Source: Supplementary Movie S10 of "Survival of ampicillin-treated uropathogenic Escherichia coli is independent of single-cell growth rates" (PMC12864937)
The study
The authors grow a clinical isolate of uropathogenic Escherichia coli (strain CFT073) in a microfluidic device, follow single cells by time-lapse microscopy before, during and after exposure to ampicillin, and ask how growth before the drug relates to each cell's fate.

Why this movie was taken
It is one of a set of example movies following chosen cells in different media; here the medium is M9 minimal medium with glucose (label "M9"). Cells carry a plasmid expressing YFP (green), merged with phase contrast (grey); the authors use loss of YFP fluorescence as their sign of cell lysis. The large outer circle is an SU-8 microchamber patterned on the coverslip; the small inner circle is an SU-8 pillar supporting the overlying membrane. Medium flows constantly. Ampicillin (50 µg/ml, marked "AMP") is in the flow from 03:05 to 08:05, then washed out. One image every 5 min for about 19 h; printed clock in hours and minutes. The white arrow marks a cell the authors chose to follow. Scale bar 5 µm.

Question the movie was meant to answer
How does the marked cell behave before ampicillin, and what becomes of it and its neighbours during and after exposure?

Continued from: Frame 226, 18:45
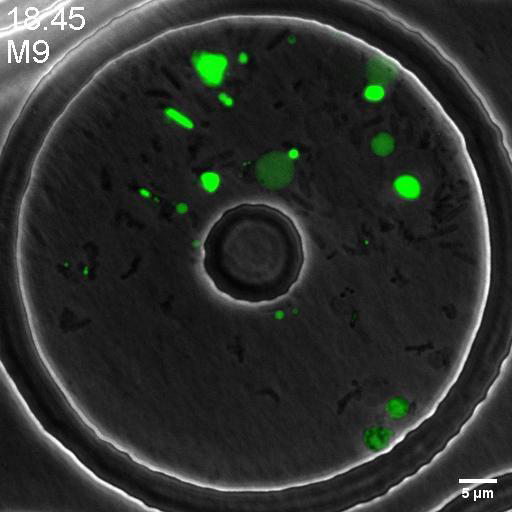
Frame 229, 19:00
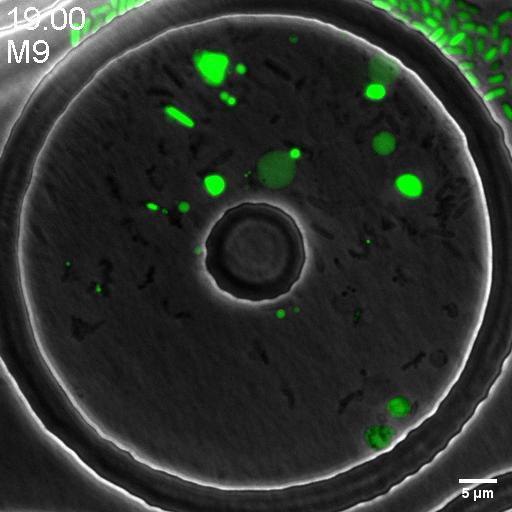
Outside the chamber, healthy-looking bacteria are now flooding in, which suggests that some of the wider population survived ampicillin or escaped full exposure and has been regrowing. No such cells are in view at 18:45. A few appear by 18:50, and dozens crowd two regions outside the chamber by 19:00. The YFP-filled area there rises about fivefold in the last ten minutes, far too fast for division on site at the earlier doubling time of nearly an hour. They have probably been pushed in by a growing colony, or carried by flow. Most are smooth rods about 2–3 µm long, without bulges, as expected once wall synthesis and septation are balanced again. Their origin is unseen.

Inside, nothing recovers. The bright rod remains a little over 4 µm long and undivided almost eleven hours after washout. The large disc holds its YFP and the wedge-shaped body near the pillar becomes slightly rounder, while the oval and angular bodies keep their shapes. Several ghosts shift by 19:00, so local flow may have changed. The regrowing cells and the damaged survivors are thus separated by the chamber wall, and nothing here links the newcomers to any cell followed earlier.

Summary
*E. coli* must cut its peptidoglycan to grow and crosslink new strands to contain turgor. Ampicillin blocks the crosslinking, which probably makes continued growth destructive. In drug-free M9, about a dozen short rods became 80–90 by 02:25, doubling in a little under an hour, while the marked cell stayed about 1.4 µm long and undivided. After ampicillin arrived at 03:05, cells kept elongating at nearly the same pace but largely stopped dividing: most were 4–5 µm long by 04:00, and the first rod lysed by 03:55.

Wall failure was widespread from 04:25. Some rods abruptly lost YFP and left dark corpses, while others released membrane-bound, YFP-filled bodies through wall gaps. By 05:55 few rods remained. After washout at 08:05 the damage continued: a dim rod lysed in place by 08:20, and spheres swelled, dimmed, reshaped, burst or drifted away. One bright rod, which had already bulged and shortened, stayed at 4–4.5 µm to 19:00 without dividing. No cell visibly regrew inside the chamber, but normal-looking rods crowded in outside it from 18:50.

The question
The marked cell did not grow before ampicillin and very probably lysed during it. Pressed against the wall, faint and about 1.4 µm long, it showed no growth or division through at least 02:00 while its neighbours divided repeatedly. Crowding blurs it between about 02:15 and 03:35, so its later identity rests on a faint cell keeping the same place between the same neighbours. That cell began to lengthen at about 03:50, reached nearly 5 µm by 06:10, pushed out a bulge at 06:15 and had lost its YFP by 06:20. The authors also describe the marked cell as non-growing and killed by lysis; they place it after treatment, so the exact time is less certain than the outcome.

Its neighbours multiplied before the drug (00:00–03:15), elongated with little division (04:00), then lysed or became wall-damaged bodies (from 03:55 on). Losses continued after washout (08:10–18:45), although washing away explains some. Not growing before the drug therefore delayed this cell's death but did not prevent it. Retained YFP at 19:00 shows that lysis is incomplete, not that cells are viable.

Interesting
1. The marked cell seems to have started growing about 45 minutes after ampicillin arrived, and died two and a half hours later. Leaving arrest during exposure may be what makes a non-growing cell vulnerable. In another movie of this study in M9, a small, dim non-growing cell stayed small through the drug and regrew about three hours after washout. I am confident of the arrest before the drug, fairly confident of the later growth, and guessing about the cause. Tracking many arrested cells isolated from neighbours, with a peptidoglycan-labelling dye, would test whether time of waking sets fate.

2. Some rounded bodies and one rod hold YFP for hours after washout, then swell, disappear or simply persist. The rod grew to about 5.8 µm, extruded a sphere and shortened before it stabilised, so it is probably damaged rather than dormant. In another *E. coli* strain, some wall-deficient, L-form-like cells do return to rods after ampicillin (PMC12074638); none visibly does so here. Membrane-potential and peptidoglycan dyes, with and without osmotic support, would separate sealed but dead bodies from slow survivors.

3. Normal-looking rods arrive outside the chamber by 19:00, probably from a growing population elsewhere. They could descend from survivors, resistant mutants or cells sheltered from flow. Regrowth somewhere is likely; its source is unseen. Wider-field lineage tracking, a dye to map drug delivery, and MIC tests and sequencing of recovered cells would distinguish these.

